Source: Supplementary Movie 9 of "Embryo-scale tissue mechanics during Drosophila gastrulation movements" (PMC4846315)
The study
The authors film whole Drosophila embryos by multiview light-sheet microscopy during early gastrulation, and use mutants, infrared laser manipulation and modelling to ask how different regions of the epithelium take part in tissue movements.

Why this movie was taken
It illustrates a laser method meant to interfere locally with tissue movement. A near-infrared femtosecond laser (1,030 nm) is focused on the apical side of the epithelium, near the overlying vitelline membrane, at lower power and longer exposure than for dissection. This is a detail of the lateral region, a single grey-scale panel, shown as a cylindrical projection (the curved embryo surface unrolled flat). Cell outlines are probably labelled with the membrane marker Gap43::mCherry, as in the paper's other laser experiments. Exposed tissue is described as very brightly fluorescent; another movie's caption calls a black spot the region of fixation, so the black area here is probably the cauterised site. About 20 min in 12 frames; no clock, scale bar or axis labels.

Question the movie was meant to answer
How do the cauterised site and the cells around it behave over time, in position and shape, and how far does any effect extend?

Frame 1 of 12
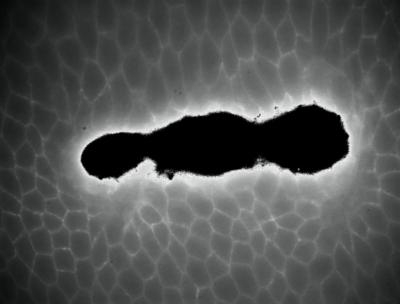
The lateral epithelium of this embryo is a single sheet of columnar cells, with apices facing the vitelline membrane and adherens junctions coupling neighbouring actomyosin cortices. Through those junctions, force made in one region moves another. In normal gastrulation, the ventral mesoderm folds inward and draws lateral ectoderm toward the ventral midline, and germband extension follows. The experiment asks what happens when a strip of this sheet can no longer flow, probably because the laser cross-links or coagulates it and perhaps anchors it to the vitelline membrane.

The laser has already acted: a black, three-lobed strip, probably made by adjoining exposures, spans roughly twelve cell widths and two to three cell rows. Its intensely fluorescent rim suggests heat-altered tissue, and the signal climbs to the display's ceiling before dropping abruptly to black, so the black interior is probably clipped signal and need not be a hole. Outlines, probably Gap43::mCherry membranes, are lost in the glare next to the strip but form a continuous mosaic within a cell or two, so gross damage appears local. Cells on one flank are elongated across the strip's axis, while those on the other are mostly rounder. That asymmetry could reflect dorsoventral stretch, regional identity or the lesion itself; one frame cannot separate these, or show whether the site is immobile.

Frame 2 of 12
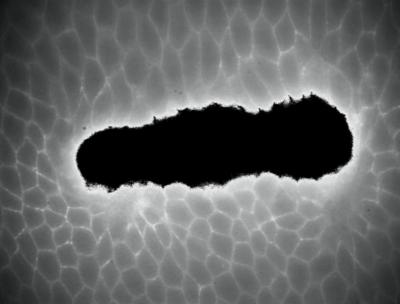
The cauterised strip is not opening like a cut. In a laser-cut epithelium under tension, the edges recoil and carry neighbouring cells outward. Here the black area grows by about 40% and fills its waists, yet the cells beside it keep nearly the same positions and neighbours. Signal rises at the same time across the whole field, by a third to a half even in cells many rows away, so the simplest reading is that more of the glare has crossed the display's ceiling, without the heat-altered zone having spread. A further exposure is not excluded, but alone it would not be expected to brighten distant membranes.

The living sheet has meanwhile begun to move from the rounder-cell flank toward the elongated one. Cells beyond both ends of the strip, and the elongated cells several rows out, shift that way by about a sixth of a cell width, while those directly flanking the strip barely move. This hints at local restraint, but one small step cannot establish anchoring. The difference in cell shape between the flanks persists.

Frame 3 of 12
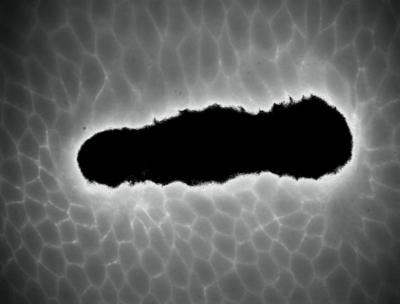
The cauterised strip now behaves as a fixed inclusion in a sheet that is being pulled past and away from it. Beyond both ends, cells move across the strip's axis toward the elongated flank by a quarter to a third of a cell width. On that flank, cells several rows out move away from the strip and slightly toward its narrower end, by about a quarter. On the rounder flank, distant cells instead slide along the strip toward its broader end, by about a quarter. Cells touching the rim hardly move anywhere. Displacement that grows with distance is shear and stretch: the junctions probably pass the strip's immobility to the nearest rows, while farther cells follow a force generated elsewhere.

That force is perhaps the ventral furrow. Germband ectoderm is known to be drawn ventrally and stretched as the mesoderm invaginates [PMC11081494], and in the study's movie of a one-sided cauterisation the cells between the site and the furrow become drawn out. The elongated flank is therefore probably ventral. The strip's outline is almost unchanged, so there is no steady spreading or recoil.

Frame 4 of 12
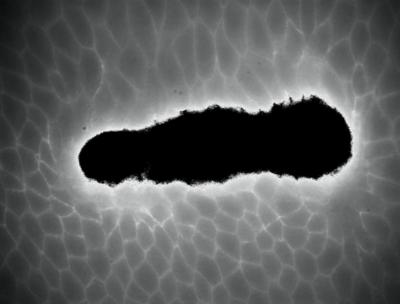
The living sheet keeps shearing around a cauterised strip that holds its place. On the flank of rounder cells, distant cells slide toward the strip's broader end by about a quarter of a cell width. The elongated cells go the opposite way along the strip, and also away from it, by a similar distance. Past both ends, cells move across the strip's axis toward the elongated flank by about a third of a cell width. Those at the narrower end and its rounder-cell corner look oblique, as expected if junctions hold the nearest rows while farther cells are carried on.

A moving specimen would carry the strip along, so these displacements are tissue flow. The general drift toward the elongated flank fits a pull from the ventral side. Opposed sliding also resembles the lateral vortices known from germband extension [PMC5843464], and cells at the ends could be deflected around the obstacle; one step cannot separate these. The black area shrinks slightly without cells moving in, which is more like falling signal than healing.

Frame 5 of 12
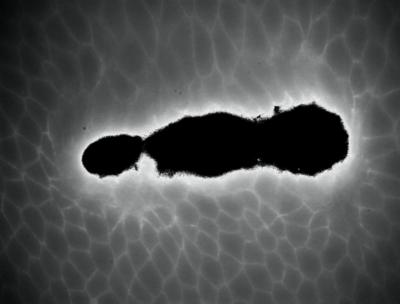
The cauterised strip is losing signal rather than healing. Its black area shrinks by nearly a quarter from every side and almost parts at the waist near the narrower end, exposing intensely bright material. Closure by a purse-string or by crawling neighbours would draw the surrounding cells inward, but cells beside the rim keep nearly the same positions and neighbours. Outlines far from the strip dim by about a fifth at the same time, so an overall loss of signal accounts for most of the shrinkage. The lobes of the first frame are re-emerging, so the black probably marks the strongest signal at the centres of separate exposures.

The lobes stay in place while the flow continues undiminished. Cells beyond the narrower end and at its rounder-cell corner move toward the elongated flank by about two-fifths of a cell width, and the farthest by nearly half. The elongated cells keep moving away from the strip by about a quarter, and distant rounder cells slide along it by a fifth. Cells at the rim do not follow, which again fits anchorage.

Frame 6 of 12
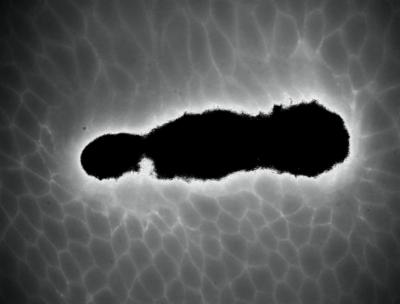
The sheet's flow is turning. At the rounder-cell corner beyond the narrower end, where movement is now fastest, cells travel toward the elongated flank by nearly half a cell width, and their drift along the strip has reversed, from toward the broader end to toward the narrower. Known germband cells move ventrally first and then begin to move posteriorly [PMC11081494], so this may be that change, with the narrower end posterior; a detour around the strip is the alternative.

On the elongated flank, cells several rows out move away from the strip and toward its narrower end by about a third of a cell width, while their membranes nearer the rim shift by less than a tenth. Outlines that ran nearly straight across the strip's axis now slant by about 15 degrees. The cells are probably being sheared between a held edge and sheet that is still moving. Along the middle of the rounder flank the slide toward the broader end is weakening.

The black area expands again and the waist refills as the whole field brightens, while cells at the rim neither recoil nor are pushed outward. The strip keeps its place, although a stiff, attached inclusion cannot be told from one bonded to the vitelline membrane.

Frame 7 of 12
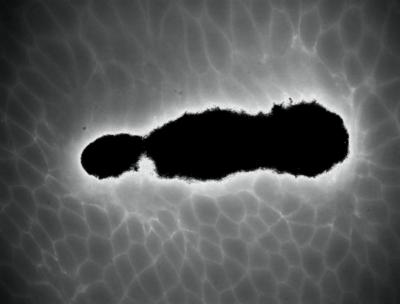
The sheet is still wrapping around the held strip, most clearly at the narrower end and its rounder-cell corner. Cells two or more rows out move diagonally, across the strip's axis toward the elongated flank and slightly away from the broader end, by more than a third of a cell width at the end and by half at the corner. Cells at the rim shift a tenth or less, and this gradient tilts and stretches the cells between. Adhesion to the immobile edge probably resists a pull generated elsewhere, with the resistance fading over two to three rows.

On the elongated flank, distant cells keep moving away from the strip and toward the narrower end by about a quarter of a cell width, so that drift is sustained. Along the middle of the rounder flank, sliding toward the broader end has largely stopped, and rows three to five shift briefly away from the strip by about a fifth. These cells are therefore not following the general movement toward the elongated flank; the strip stands between them and the pull.

The black outline barely changes while the tissue flows, so strip signal and tissue movement are largely uncoupled. Whether the curved path is a normal vortex or a detour remains unresolved.

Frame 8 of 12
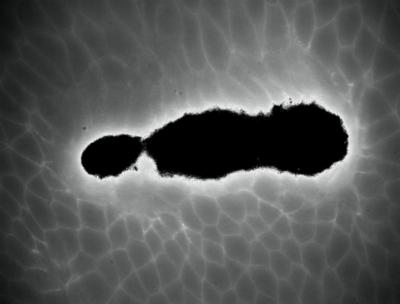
The living sheet speeds up around a strip that still has not shifted. Outside the narrower end and at its rounder-cell corner, junctions travel toward the elongated flank and, almost as fast, away from the strip's broader end, by about half to two-thirds of a cell width in all. On the elongated flank near the broader end, cells several rows out keep drifting toward the narrower end and away from the strip by about a third. Cells along the middle of the rounder flank hardly move and keep their neighbours, so they lie in the strip's mechanical shadow.

The fastest cells are also changing shape. At the far corner, narrow oblique cells carry kinked, very bright junctions, as if compressed, while apices beside them are widening. Nearer the rim on the rounder flank, short bright membranes meet at a bright point beside small apices. Probably these cells are squeezed between held and moving tissue, or a junction is shortening before intercalation. Folded membrane would look similar, and no completed neighbour exchange is visible.

The strip's waist thins slightly without cells moving in, so this again looks like signal change rather than closure.

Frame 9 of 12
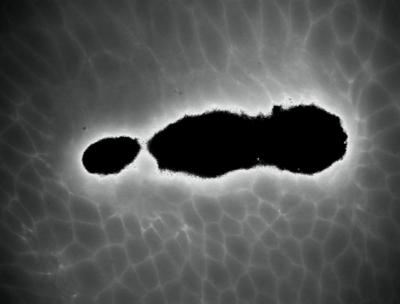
The anchored strip still resists the flow, and the cells keep streaming past its narrower end. Junctions beyond that end and at the rounder-cell corner move diagonally, toward the elongated flank and away from the strip, by about three-fifths of a cell width, whereas those along the middle of the rounder flank barely move. On the elongated flank, distant membranes continue a smaller drift, a fifth to a third of a cell width, toward the narrower end and away from the strip. This persistence suggests a sustained pull from outside the site, with adhesion to the held edge slowing the nearby rows.

Several apices at the rounder-cell corner are now much wider than their neighbours, with faint membranes and bright kinks at their edges. Stretching is the likely reason, though rounding before division could also broaden an apex. The bright, small-apex cluster hardly moves and shows no clear neighbour exchange. That fits crowded or folded membrane near the restraint, and a stalled junction remains possible.

The smaller lobe has separated from the rest across a very bright bridge, but neighbouring cells have not moved in and the strip's ends hold position. This is probably signal falling below clipping between separate exposures, not tissue regrowing.

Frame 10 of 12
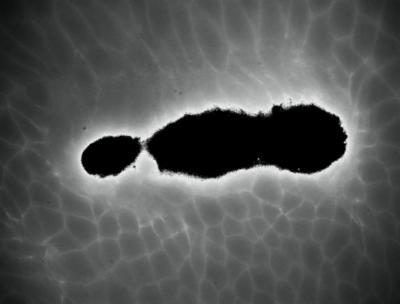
The flow continues around the narrower end, and its gradient along the rounder flank now shows how far the restraint reaches. Beyond that end and at its rounder-cell corner, junctions travel diagonally away from the strip and toward the elongated flank, by two-thirds to three-quarters of a cell width. Moving along the flank toward the strip's middle, each successive cell shifts less: about a third of a cell width at the near edge of the bright, small-apex cluster, and almost nothing beyond it. The middle cells stay put through all four or five visible rows, so the shadow behind the strip is deeper than the restraint around its end. Cells just outside the cluster keep their neighbours and broaden, so some of the mismatch is probably absorbed by stretching apices. No neighbour exchange is clear, and the cluster still looks like crowded or folded membrane at the edge of the held region.

On the elongated flank the drift is now strong only near the narrower end. The two lobes nearly rejoin through a speckled bridge while both ends of the strip stay fixed. That reversal suits a signal hovering near the clipping level and weighs against tissue regrowing or tearing between them.

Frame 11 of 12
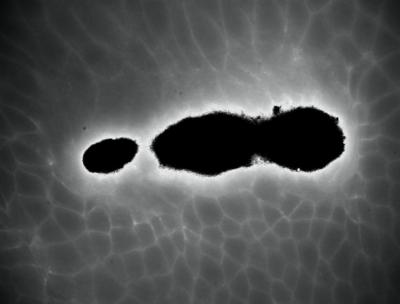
The tissue keeps flowing around the narrower end, and the pull now reaches into the rounder flank. Beyond that end and at the rounder-cell corner, cells move diagonally, away from the broader end and toward the elongated flank, by about three-fifths to three-quarters of a cell width. The near edge of the small-apex cluster follows by about two-fifths, its core by a quarter and its far edge by less than a fifth. The cluster therefore straddles the transition from held to moving tissue and is probably being drawn out. Along the middle of the flank, rows three to five also begin to slide toward the narrower end, by nearly a fifth, while the row beside the rim stays in place. The held region is thus starting to be sheared from its far side.

No neighbour exchange is clear, so stretching apices probably absorb much of the mismatch, and apices at the corner remain conspicuously wide. Distant elongated cells shift only by about a fifth, so the flow remains uneven around the site. The smaller lobe separates again and the other waist notches, while both ends and the nearby cells hold position, as expected for signal dipping below clipping between exposures rather than closure.

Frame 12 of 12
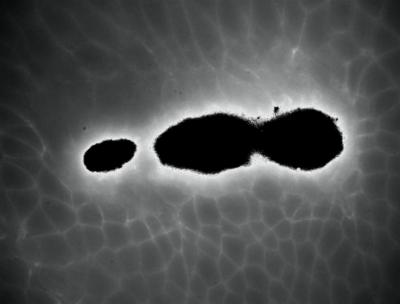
The strip ends the movie where it began, a held patch in a sheet still flowing past it. Beyond the narrower end and at its rounder-cell corner, junctions again move diagonally, toward the elongated flank and away from the strip, by about half to two-thirds of a cell width. The near edge of the small-apex cluster follows by about two-fifths and its far edge by a sixth. Cells farther out along the middle of that flank creep the same way by about a seventh, while the row at the rim keeps its place. The drag is reaching along the flank, probably through adherens junctions, with no clear neighbour exchange.

Over the whole movie, cells at that corner have travelled more than four cell widths and elongated cells several rows out about two, while the middle of the rounder flank has a net shift of about half a cell. Elongated outlines now slant by about 27 degrees several rows out, and more steeply next to the held edge.

Both ends of the strip shift only by the shrinkage of the black area, and no cells move in or recoil, so there is no sign of healing or tearing. This supports anchorage. Bonding to the vitelline membrane remains inferred.

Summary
The lateral ectoderm is a continuous sheet whose junctions pass force from cell to cell, so holding one patch changes how its neighbours deform. Times assume evenly spaced frames, about 1.8 min apart. At 0 min the cauterised strip already spans about twelve cells. By about 2 min the black area is 40% larger, but the whole field brightens with it and neighbours neither recoil nor are pushed away. From about 2–4 min, cells past both ends and on the elongated flank move in one general direction, away from the rounder flank, while the strip holds its place. From about 9 min the flow past the narrower end also turns along the strip, away from the broader end, and speeds up from about a third to three-quarters of a cell width per frame; elongated outlines slant from about 5 to 27 degrees. The middle of the rounder flank first slides toward the broader end, stops by about 11 min, and creeps back after about 16 min. No healing, tearing or completed neighbour exchange is clear. The elongated flank is probably ventral, and the pull probably comes from mesoderm invagination followed by germband extension; germband cells are known to be drawn ventrally and stretched in this way [PMC11081494].

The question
The movie answers this largely. The site stays in place throughout while cells at the narrower end's corner travel more than four cell widths, which supports anchorage. Its black outline grows at frame 2, then shrinks with reversals and separates by frames 9–12. These changes follow the brightness of the whole field very closely, and neighbours do not follow them, so they report signal level, not wound size. Around the ends and on the elongated flank, movement is about a tenth of a cell width or less at the rim and recovers over two to four rows. Behind the strip, on the rounder flank, the effect reaches deeper: all four or five visible rows are nearly still in frames 8–10. The study's other movies agree. Untreated lateral cells move toward the ventral side together, and after a one-sided cauterisation the intact flank moves ventrally by many cell widths while the site stays still and rows far dorsal to it move little. The full reach is not visible here because the deformation runs out of view, and there is no scale. In the study's cross-section the fixed spot stays at the embryo surface; direct attachment to the vitelline membrane is still inferred.

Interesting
First, apices near the narrower end, at the rounder-cell corner, become much wider from frame 8 onward. The cells may absorb mismatched flow by stretching instead of intercalating; in normal embryos, ectoderm pulled by the mesoderm stretches without passive rearrangement [PMC11081494]. Cells entering from outside the view, or rounding for division, could also contribute. I am fairly sure of the widening, less of the cause. Tracking areas and neighbour exchanges in a larger field would test it.

Second, a cluster of small apices with bright membranes lies on the rounder flank from about frame 5 and is drawn out in frames 10–12, and kinked, bright junctions appear several rows beyond the narrower end from frame 7. These could be buckled membrane, stalled junctions or stressed cells. Confidence in the cause is low; depth sections with myosin and E-cadherin reporters would separate them.

Third, the two flanks respond differently: elongated cells are pulled away and slant, while mid-flank rounder cells barely shift. The simplest reading is that the strip stands between the rounder flank and the pull, like a breakwater; different local stiffness is possible too. Confidence is high for the difference, moderate for shielding. Cauterising at other dorsoventral positions and measuring recoil on both flanks would help.

